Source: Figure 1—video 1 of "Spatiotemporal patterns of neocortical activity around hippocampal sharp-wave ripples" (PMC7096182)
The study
The authors image voltage or glutamate signals over much of the dorsal neocortex of mice, asleep or under urethane, while recording from hippocampal CA1 on the same side, to relate cortical activity to hippocampal sharp-wave ripples.

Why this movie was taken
It is an example of the raw recording, with no stimulus. A urethane-anaesthetised C57BL/6J mouse has a wide window over the right hemisphere stained with the voltage-sensitive dye RH-1691. Top: dye signal as ΔF/F0, filtered 0.5–6 Hz, colour scale -0.07% (dark blue) to 0.2% (red); lateral is right, posterior down; the white dot is probably bregma, as in the paper's figure. Below, blue traces: hippocampal local field potential (LFP, mV), 0.1–1000 Hz (middle) and 100–250 Hz, the ripple band (bottom), on a 0–20 s axis; the red vertical line at the left edge is probably a time cursor. Camera rate 100 Hz; the printed clock runs about 0 to 20 s, and many file frames are repeats. Scale bar 1 mm.

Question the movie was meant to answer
What does spontaneous voltage activity across the cortex look like over time, alongside the hippocampal LFP and ripple-band signal?

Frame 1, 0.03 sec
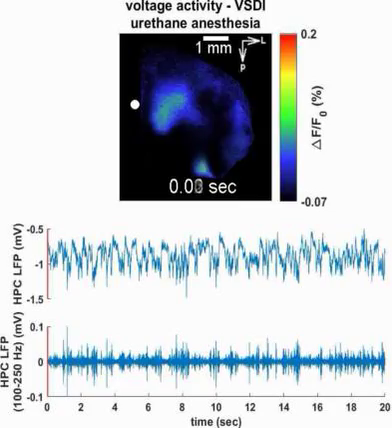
The neocortex here is running on its own under urethane, which in other work drives slow alternation between up states, when neurons depolarise together through recurrent excitation, and down states, when they fall quiet. RH-1691 sits in neuronal membranes, so its signal reports mainly summed, largely subthreshold potential in the superficial layers. Beneath this cortex, CA1 can produce sharp-wave ripples: CA3 input synchronises pyramidal cells, and fast inhibition paces them at roughly 100–250 Hz. Their output can reach neocortex through the subiculum, entorhinal and retrosplenial areas, while cortical up states can in turn bias when ripples occur. The recording lets us compare the two without a stimulus.

At 0.03 s the cortex is regionally split. Populations just lateral to bregma, probably motor and limb somatosensory cortex, are moderately depolarised, as is a small separate posterior patch, probably visual cortex. A lateral band is weakly active, while the central and posteromedial cortex is at the bottom of the scale; after 0.5–6 Hz filtering, that means low relative to its own recent level. One frame cannot show whether these patches are growing or fading. CA1 starts with little ripple-band power; the clustered bursts, including a large one near 1.2 s, lie ahead of the cursor.

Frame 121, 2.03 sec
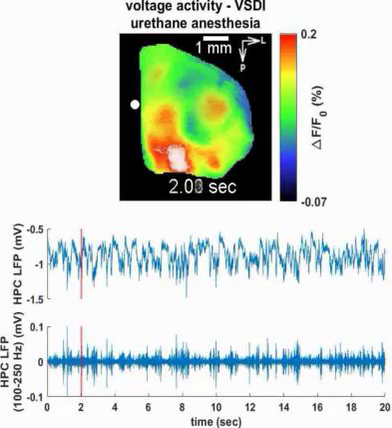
The cortex cycles through several depolarised and suppressed states within 2 s, with its regions partly out of step. Activity rises broadly by about 0.13 s, then contracts to posterior cortex, where a probable medial visual focus exceeds the scale at 0.28–0.33 s. Central and posteromedial populations take over near 0.4 s, and visual cortex peaks again at 0.66 s. By 1.08 s nearly the whole hemisphere is depolarised except a visual patch; anterior and central areas then fall silent while posterior cortex stays active until about 1.23 s. By 1.36 s most posteromedial cortex is suppressed while lateral somatosensory cortex, a small anteromedial patch and a posterolateral patch are depolarised. At 2.03 s nearly the whole hemisphere is elevated, most strongly posteromedially (probably retrosplenial and medial visual cortex), where the signal exceeds the scale.

The somatosensory and anteromedial patches repeatedly rise and fall together (1.08, 1.36, 2.03 s). The anteromedial patch lies roughly 1 mm anterior and lateral to bregma, where somatosensory cortex sends dense axons to motor cortex in other mouse work (PMC11469677). Local recurrent excitation probably sustains each peak, with adaptation and inhibition helping to end it.

CA1's large ripple-band burst near 1.2 s falls as anterior cortex shuts off and posterior cortex is still active, but the stronger 2.03 s peak meets only a small burst. One sequence cannot establish that either region drives the other.

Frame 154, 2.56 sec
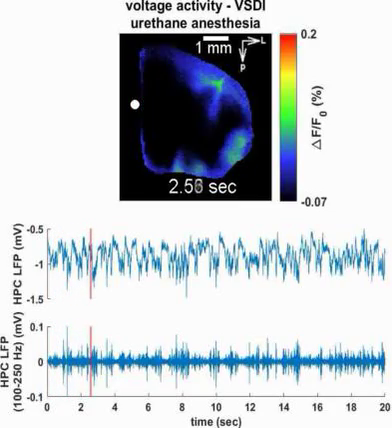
The neocortex leaves its broad up state region by region and falls into the deepest low so far, probably a near-synchronous down state. Posterior populations switch off first: the posteromedial peak is gone by about 2.1 s and strongly suppressed by 2.2 s. Lateral somatosensory cortex also dips, then fires up again to a focal peak at 2.26 s with its anteromedial partner. This supports their coupling, although the anteromedial patch outlasts the somatosensory peak, so the pair is not locked at offset. Near 2.43 s depolarisation returns along the midline, from probable retrosplenial cortex forward to limb areas beside bregma, but does not recruit lateral cortex; by 2.56 s only faint lateral and posterior islands remain.

Adaptation currents, synaptic depression and inhibition probably end recurrent firing in each area, while loss of long-range excitation pulls the others down. Filtering may exaggerate the undershoot.

A sharp CA1 ripple-band burst near 2.4 s coincides with this medial rise, so hippocampal output could contribute to it, or both could follow shared drive. The CA1 LFP is now starting a large negative swing, with another ripple-band cluster near 2.7–2.9 s; the cortical silence falls between the two bursts.

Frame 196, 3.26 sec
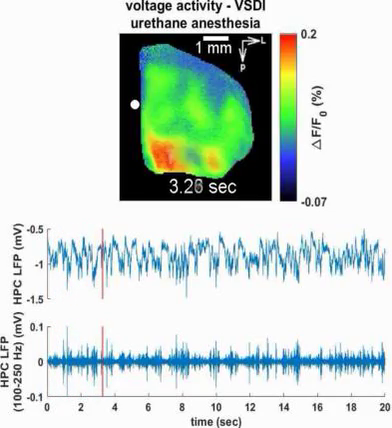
The neocortex makes a brief up state, falls silent again, then recovers in a front that sweeps from anterolateral to posteromedial areas. At 2.66 s most areas depolarise, strongest in posterior cortex, while the posteromedial edge stays low. By about 2.83 s nearly everything is suppressed except a faint midline strip, probably retrosplenial. Small medial limb and somatosensory islands appear first (2.88 s); somatosensory and anterior populations then fill in, with a sharp border against still-silent posterior and medial cortex at 3.06 s. That border is gone by 3.16 s, when posterior and medial cortex are active and somatosensory cortex has dipped; by 3.26 s elevation is broad, peaking posteromedially. Crossing roughly 2 mm in 0.1 s fits recurrent and long-range excitation recruiting recovered neighbours, though staggered thalamic drive could look similar. Slow waves running from somatosensory to visual and retrosplenial cortex are a known motif in anaesthetised mice (PMC5401891).

The low near 2.83 s is deeper than the one at 2.56 s, and the 2.66 s activation means simple silence did not precede the 2.7–2.9 s CA1 cluster. That cluster overlaps the retrosplenial persistence, which could reflect hippocampal output or just late recruitment. At the new up state CA1 makes only one small ripple-band burst (3.2 s), so a strong posteromedial peak does not need a large one.

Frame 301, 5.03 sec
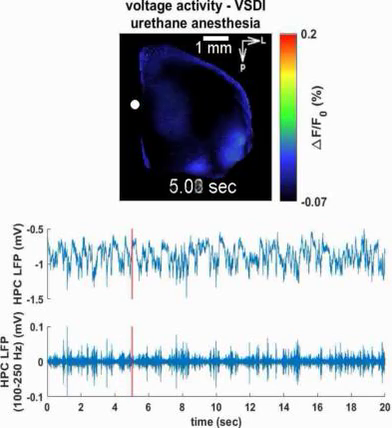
The neocortex runs through several up-down cycles, and its areas take different turns, so no single region always leads. After the 3.26 s peak, medial visual and probable retrosplenial cortex drop first while visual and posterolateral areas outlast them (3.43 s). By 3.53–3.58 s anterolateral populations are silent, but medial visual and parietal cortex have switched on again. This fits adaptation and inhibition limiting each area's active period, with posterior networks able to reignite within about 0.1 s.

A tall CA1 ripple-band burst near 3.55 s coincides with this posterior reignition; hippocampal output could help drive it, but so could recovery from adaptation alone. After weak, patchy activity at 3.86 s, a broad up state peaks at 4.13–4.18 s, exceeding the scale in medial limb and then probable retrosplenial cortex, while posterior visual areas are low. Visual cortex is active by about 4.4 s as central areas fall. Somatosensory cortex then peaks again at 4.53 and 4.83 s, first with retrosplenial and then with anteromedial cortex.

By 5.03 s only faint posterior and lateral islands and a weak area near bregma remain. CA1 ripple power is low near both the 4.16 s peak and this silence, so cortical state alone does not predict bursts.

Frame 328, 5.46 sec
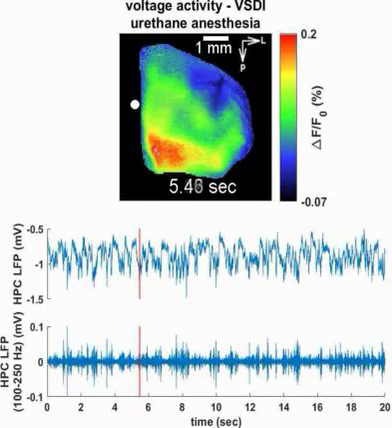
The neocortex completes its down state, then recovers in another wave from anterolateral to posteromedial areas. By 5.16 s even the posterior islands are gone, leaving almost the whole window at the bottom of the scale. By about 5.26 s probable somatosensory cortex has depolarised, and activity then extends toward the midline. It pauses at posterior cortex: near 5.36 s a focal peak sits at that border, probably parietal cortex, beside a separate posterolateral patch, while anterolateral populations already dip. By 5.46 s posterior cortex has switched on, peaking in probable retrosplenial and medial visual areas.

This repeats the route seen near 3.06–3.26 s, so anterolateral cortex may be readier to restart after deep silence. The pause suggests posterior networks need enough converging excitation, or recovery time, before igniting; delayed thalamic drive remains possible. CA1's broadband LFP falls as the wave spreads, but ripple-band power stays low, so a large ripple burst is not needed for this posteromedial peak.

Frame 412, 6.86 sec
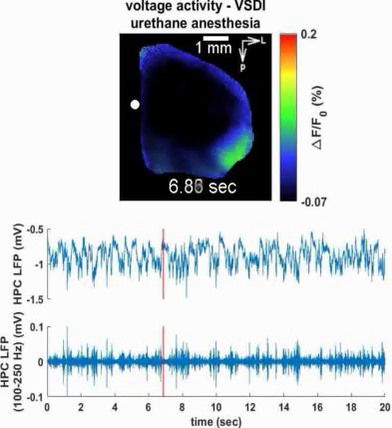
The neocortex's up state broadens, breaks into separate regional activations, rebuilds once more and collapses into another deep down state, so this shutdown is piecemeal rather than a single reversing wave. By about 5.76 s somatosensory and parietal populations join the medial ones in a near-global peak, while a small visual patch has already dropped. Near 5.9 s anterior, probably motor, cortex is low but posterior cortex is high; by 6.08 s all but a lateral motor-somatosensory area is nearly silent. Weaker activity then appears in somatosensory and anteromedial cortex (6.16 s), motor and posterolateral cortex (6.46 s), and medial limb and retrosplenial cortex (6.6 s). From there depolarisation spreads over most of the hemisphere by 6.73 s, exceeding the scale in parietal and medial visual cortex, before it collapses in about 0.15 s. By 6.86 s only a posterolateral patch, perhaps auditory or temporal association cortex, is clearly depolarised. Local networks can thus reignite repeatedly and, when enough recover, recruit the rest; adaptation and inhibition probably end each round.

CA1 makes a burst near 5.9 s, with posterior cortex active, and a ripple-band cluster near 6.4–6.8 s that overlaps the posteromedial build-up and peak. Hippocampal output could contribute, but these sequences cannot show it. As the cortex falls quiet, CA1's LFP sits high with low ripple power, as near 5.16 s, suggesting a shared slow rhythm.

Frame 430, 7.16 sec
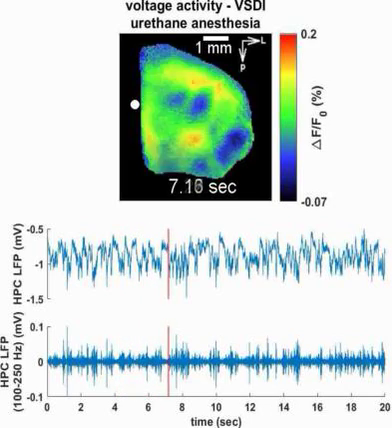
The neocortex sinks into its down state, then restarts from several sites at once, repeating the anterior-to-posterior recovery of 3.06 and 5.26 s. The posterolateral population stays depolarised and even sharpens through the silence near 6.96 s, yet it does not seed the recovery. Faint foci appear separately in probable somatosensory and anteromedial cortex near 7.0 s, joined by one near the midline by 7.06 s. They merge within about 0.1 s, stop briefly at still-silent posterior cortex, then recruit it by 7.16 s, peaking in probable parietal and retrosplenial areas. Near-simultaneous separate foci favour shared thalamic or long-range cortical drive, with local excitation then filling the gaps.

As the wave arrives, the posterolateral patch drops, as do two central spots near the early foci. Adaptation or recruited inhibition could explain both.

CA1's LFP turns downward as the cortex reactivates, supporting a shared slow rhythm. Its ripple band is still quiet; the next cluster lies ahead, so this cortical wave precedes it.

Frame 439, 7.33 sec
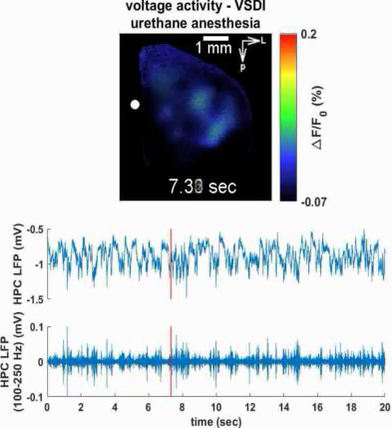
The neocortex ends this up state almost at once, about 0.3 s after its first foci appeared, and nearly the whole hemisphere falls back into a probable down state. Activity is still broad at 7.20 s, then collapses in about 0.1 s. The posterolateral patch, active through the previous silence, goes down first and deepest, which supports local adaptation there. Visual and retrosplenial areas, recruited last, are already fading at 7.26 s and silent by 7.33 s. Adaptation alone fits this brief activity poorly, so they may have lost drive or been inhibited.

Somatosensory and anteromedial populations outlast them, again together. The somatosensory focus rebounds where a low spot lay at 7.16 s, so that dip was a brief pause; it and a lateral strip are the clearest survivors.

CA1's LFP has fallen to about its middle range during this cortical silence, unlike the high levels at 5.16 and 6.86 s, and a small ripple-band burst is under way, weakening a fixed shared rhythm. The collapse precedes the main coming cluster.

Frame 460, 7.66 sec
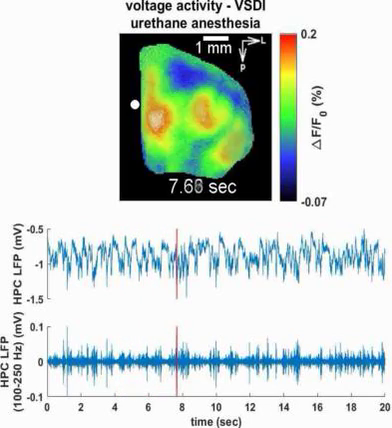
The neocortex completes its down state, then builds a new up state from separate islands instead of the anterolateral-to-posteromedial front seen earlier. The surviving lateral foci are silent by about 7.36 s. Weak activity appears near the midline and in posterior cortex from 7.43 s while probable somatosensory and posterolateral (perhaps auditory) populations sink lowest. These two then reverse together: both are active by 7.56 s and strong by 7.6 s, joined by a medial focus just behind bregma, probably hindlimb or neighbouring midline cortex. By 7.66 s that focus exceeds the scale as the lateral pair fades, while anterior, probably motor, cortex stays low.

The lateral pair's sharp borders and shared timing favour parallel thalamic or long-range cortical drive over spread through neighbouring tissue. Deep hyperpolarisation may have helped them recover, although filtering can exaggerate a dip before a peak.

CA1's ripple-band cluster is now under way, with a tall burst near this medial peak. The lateral activation came slightly earlier, so this burst did not start the up state, though smaller preceding ripple activity might have contributed.

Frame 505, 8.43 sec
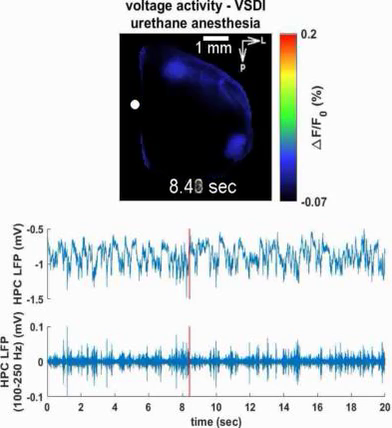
The neocortex drops its three-focus up state, rebuilds a near-global one, then passes activity among regions for about 0.4 s before nearly all of it enters a deep down state. By 7.76 s the medial and posterolateral populations have fallen silent, while two foci, probably retrosplenial and visual, switch on beside still-active somatosensory cortex. From these, depolarisation spans the whole window by 7.88 s, strongest posteriorly. Posterior visual and parietal cortex shuts off first, leaving anterior and medial areas near 7.98 s. Activity then retreats: a medial strip, probably retrosplenial, remains at 8.06 s, visual cortex peaks at about 8.2 s, and both are active by 8.26 s as anterolateral cortex weakly returns. By 8.43 s only faint anterior and posterolateral islands remain. Local adaptation or inhibition could produce these quick exchanges, with different areas reigniting as they recover.

CA1's ripple-band cluster spans the posterior-led peak and this posterior persistence, and a sharp negative LFP deflection falls near 8.25 s, close to the visual peak. Hippocampal output could help sustain posterior activity, or both could follow shared drive. As cortex falls silent, ripple power drops and the LFP swings upward, as near 5.16 and 6.86 s, so the link with a slow rhythm looks recurrent but, given 7.33 s, not fixed.

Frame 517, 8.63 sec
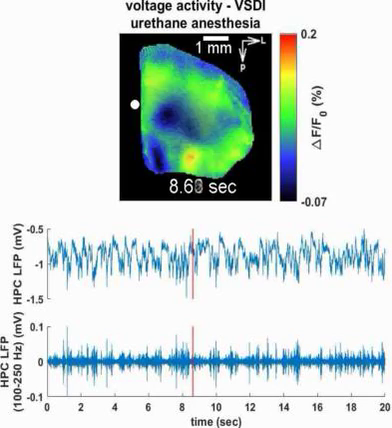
The neocortex leaves its down state within about 0.15 s, this time recovering from its edges inward rather than as an anterior-to-posterior front. The posterolateral population, perhaps auditory, survives the deepest silence near 8.46 s and strengthens in place. By about 8.5 s an anterolateral band is rising too, and visual cortex starts a separate focus. Somatosensory and anteromedial patches are clear by 8.56 s, and by 8.63 s activity bridges most gaps, peaking in visual cortex. Separate, nearly simultaneous starts favour shared thalamic or long-range drive, with local recurrent excitation filling in between.

A central area behind and lateral to bregma, probably hindlimb or parietal cortex, shrinks but stays low, as does a probable retrosplenial strip. Retrosplenial cortex was active until about 8.26 s, but so was visual cortex, so recovery time alone cannot explain its delay; weaker input or inhibition could.

CA1's ripple band is quiet throughout, so this reactivation follows the earlier cluster without needing a concurrent large burst.

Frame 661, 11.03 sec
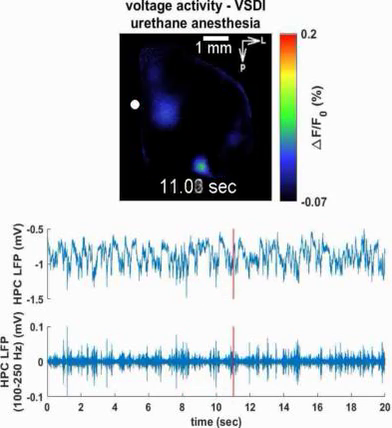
The neocortex passes through repeated broad up states separated by regional exchanges, then enters a deep, probably down, state. The edge-first recovery becomes near-global by 8.73 s and collapses by 8.98 s. At 9.03–9.13 s motor and somatosensory populations restart behind a sharp border with silent posterior cortex, which follows by about 9.23 s; by 9.43 s only weak central activity persists. A visual focus ignites at 9.53 s, and depolarisation moves medially into probable retrosplenial cortex by 9.68–9.73 s, both exceeding the scale, before visual cortex shuts off. A similar order returns at 10.53 s (visual) and 10.63 s (retrosplenial, with visual cortex newly silent). Visual cortex may thus help recruit retrosplenial cortex and adapt first, though delayed thalamic drive could do the same. Medial and posterior cortex peaks again near 10.8 s.

By 11.03 s a small visual focus and a probable hindlimb patch are the main survivors. The latter was suppressed at 8.63 s, so no fixed set of areas resists silence.

CA1 bursts near 9.7 and 10.0 s overlap posterior activity, and one near 10.9 s overlaps the fading posteromedial activation, but the 10.63 s retrosplenial peak has little ripple power. Ripple power is low again as the cortex falls silent at 11.03 s.

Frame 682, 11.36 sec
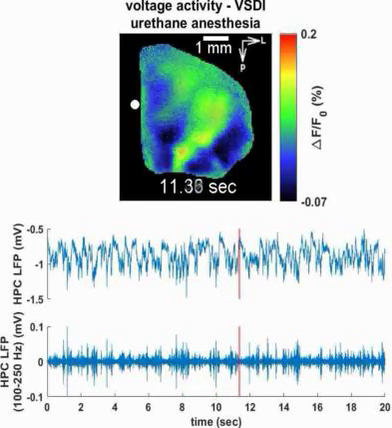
The neocortex leaves its down state through two largely separate activations that meet. The visual focus that survived the silence grows along the posterior edge toward the midline by 11.18 s. The hindlimb patch strengthens briefly near 11.08 s, then fades. Probable somatosensory cortex then ignites from near silence, is strong by about 11.25 s and peaks near 11.3 s. By 11.36 s it is weakening as activity bridges posteromedially, probably through parietal cortex, to a new posterior peak.

Somatosensory cortex starts with silent tissue between it and the visual focus, so thalamic or long-range drive is more likely than continuous local spread; recurrent excitation could then build the bridge. The original visual and hindlimb sites are now low, as the persistent posterolateral patch was at 7.16 s, probably through local adaptation or inhibition.

CA1's ripple cluster ends before the somatosensory surge, which could follow it by coincidence or influence. Its LFP is high with the cortex active, further weakening a fixed phase relationship.

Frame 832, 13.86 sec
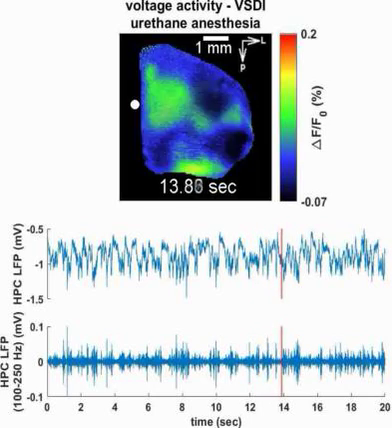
The neocortex builds an up state that stays broad for about 0.25 s, then passes through deep lows and patchier recoveries. By 11.68 s the earlier bridge has become near-global depolarisation, exceeding the scale in posterior cortex at 11.78 s, with probable retrosplenial cortex active until about 12.0 s. Most areas are silent at 12.23 s and again at 12.63 s, with motor and posterior recovery between (12.38 s), fitting adaptation or inhibition after intense firing. A focus behind bregma, probably hindlimb cortex, survives at 12.66 s, but is itself silent by 12.83 s while somatosensory cortex peaks; it returns with patchy partners at 13.06 s. A near-global up state led by somatosensory and motor cortex follows at 13.28 s, a slightly more lateral focus outlasts it (13.46 s), and most of the window is silent by 13.53 s. At 13.73 s visual, somatosensory and motor areas are strongly active around a silent medial limb region; by 13.86 s that region is active and somatosensory cortex is low. Medial limb networks therefore take turns with lateral ones, probably through adaptation or inhibition, rather than resisting silence.

Somatosensory and anteromedial cortex peak together at 13.28 s but separate at 13.86 s, so their coupling is conditional.

CA1 bursts overlap the retrosplenial persistence (11.95 s), the patchy activation (13.05 s) and near-silence (13.5 s), while the 11.76 s peak has little ripple power. Ripple timing does not track overall cortical amplitude.

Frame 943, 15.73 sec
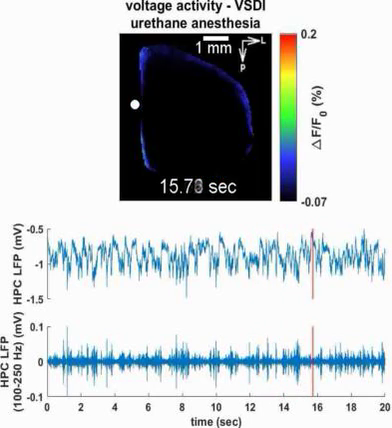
The neocortex alternates depolarisation between anterior and posterior networks, then enters one of its most complete down states. Activity first contracts to central and small visual foci (14.13 s), returns with a strong posterolateral peak (14.28 s), then expands through motor and somatosensory cortex while posterior areas stay silent (14.48 s). At 14.73 s probable retrosplenial cortex peaks strongly, and a small patch there persists to about 14.93 s as most of the hemisphere falls silent. By 15.13 s it is low while anterior, lateral, visual and posterolateral populations are active, but by 15.23 s it has rejoined a band of active posterior cortex as anterior areas shut off. Anterior cortex leads again at 15.43 s and posterior cortex at 15.53 s, so the two networks exchange activity about every 0.1–0.2 s, probably through local adaptation and recovery. By 15.73 s only a faint rim remains, nearly as complete a silence as at 5.13 s. Widespread adaptation plus loss of shared thalamic or long-range excitation probably explains this collapse, although filtering could deepen it.

CA1's dense ripple-band cluster near 14.6–14.9 s overlaps the retrosplenial peak and its persistence, fitting a hippocampal contribution, but similar peaks at 5.46 and 10.63 s lacked one. At the silence, CA1's LFP is high and its ripple band quiet, repeating the pattern of 5.16, 6.86 and 8.43 s: a frequent but not fixed association.

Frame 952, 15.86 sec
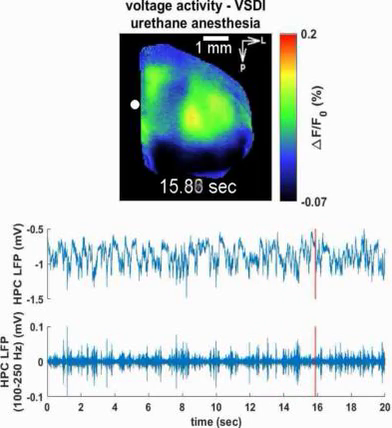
The neocortex escapes its near-complete silence in about 0.13 s, restarting across its anterior two-thirds almost together while posterior cortex stays off. Just after 15.73 s, faint depolarisation spans this whole territory, already strongest near its posterior edge. It then sharpens into anteromedial, medial limb and paired somatosensory foci. By 15.86 s the somatosensory foci have merged and lead, the anteromedial patch is strong, and the medial limb focus has faded as a midline strip behind bregma, probably anterior retrosplenial cortex, rises.

Such broad onset favours shared thalamic or long-range drive onto uniformly recovered networks, with recurrent excitation then amplifying the best-connected ones. The somatosensory-anteromedial pairing returns after separating at 13.86 s. The sharp border with visual cortex resembles 3.06, 5.36, 7.1 and 9.1 s, so posterior networks repeatedly lag after deep silence; only the far posterior rim has begun to rise.

CA1's LFP falls from its peak as the cortex reactivates, as near 5.4 and 7.1 s. Ripple-band power remains low, so no large burst accompanies this restart.

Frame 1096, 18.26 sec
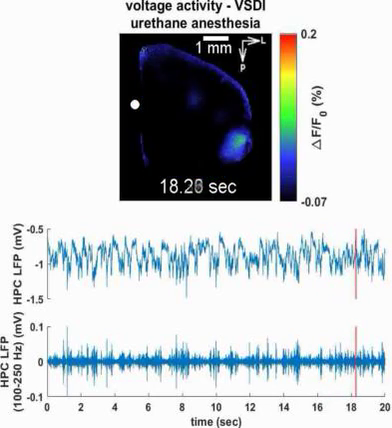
The neocortex completes the restart, alternates between posterior and anterior networks through several cycles, then falls into another deep, probably down, state. Posterior populations that were silent at 15.86 s are active by 16.0 s and again at 16.28 s, both medially (probably retrosplenial and medial visual) and posterolaterally, while somatosensory cortex has shut off. Motor and lateral areas hold the activity at about 16.6 s with medial and posterior cortex silent, and a posterior-weighted up state follows at 17.08 s. After a brief low, a sharp focus, probably hindlimb or parietal cortex, stands out at 17.46 s beside low somatosensory cortex. Nearly everything is silent at 17.73 s, yet by 17.98 s a near-global up state exceeds the scale in probable retrosplenial and medial visual cortex. Such reversals fit local adaptation and recovery setting each network's turn.

By 18.26 s the posterolateral patch is the only clear survivor, as near 6.96 and 8.46 s. Local recurrent excitation or separate thalamic input may favour its persistence, though it failed at 15.73 s.

CA1 bursts near 16.2 s, with the posterior peak, and near 18.0 s, with the near-global one, so hippocampal output could contribute. In the final silence its LFP is moderately high and its ripple band quiet, a weaker version of the 15.73 s pattern.

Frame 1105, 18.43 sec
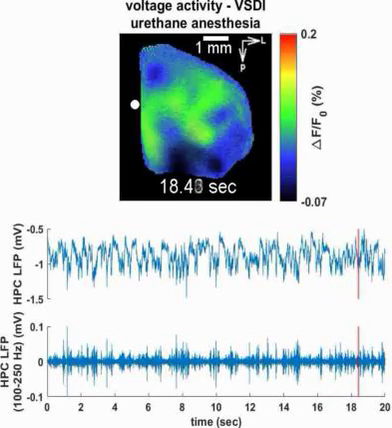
The neocortex restarts within about 0.17 s, again with anterior and central areas ahead of posterior cortex. The posterolateral patch strengthens first, but silent tissue separates it from the new foci: probable somatosensory cortex, growing from an island already faintly visible at 18.26 s, and a more medial focus, probably limb cortex. Both are strong by about 18.38 s, when visual cortex still forms a sharply bordered silent zone. By 18.43 s activity has joined across the centre and flanks that zone, with a midline strip, probably retrosplenial, and a parietal focus. Recruitment around visual cortex fits selective midline and parietal connections better than uniform local spread, though staggered thalamic input could do the same.

The posterolateral patch shuts off as the others rise, as at 7.16 s, supporting local adaptation or recruited inhibition. Anteromedial cortex stays low beside active somatosensory cortex, so their pairing is again conditional. CA1 shows only modest ripple-band activity, with no large burst accompanying this restart.

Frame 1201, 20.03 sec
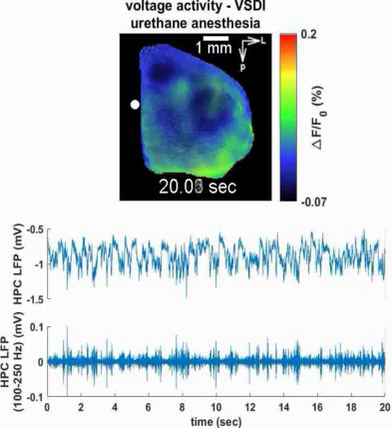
The neocortex ends the recording with two strong, posterior-weighted up states separated by a collapse and patchy recovery. Medial limb and parietal populations outlast others near 18.66 s and most of the hemisphere is silent at 18.78 s; near-global depolarisation then exceeds the scale in probable retrosplenial and visual cortex by 18.93–18.98 s. The posterolateral patch is a sharp low amid this peak, so even intense recruitment does not override local inhibition or adaptation. Activity contracts toward midline and visual cortex (19.23 s), then to a visual focus with weaker parietal and somatosensory islands (19.46 s). Visual, posterolateral and medial limb areas are active by 19.76 s and build to a strong retrosplenial and visual peak at 19.93–19.98 s, which fades to a modest posterior rim by 20.03 s; filtering may distort this last state.

CA1's ripple band is only modest near the 18.96 s peak, but bursts at 19.75–19.95 s overlap the rise to the final one. Across the 20 s, the 25 tallest ripple-band peaks accompany several cortical states, yet within about 0.1 s the retrosplenial signal averages roughly 0.04%, against 0.01% at random times, while somatosensory and motor cortex do not rise. This is suggestive rather than firm. It fits hippocampal output reaching retrosplenial cortex through the subiculum (PMC7181800), but retrosplenial neurons also activate before ripples in sleeping mice (PMC7007963), so the direction stays open.

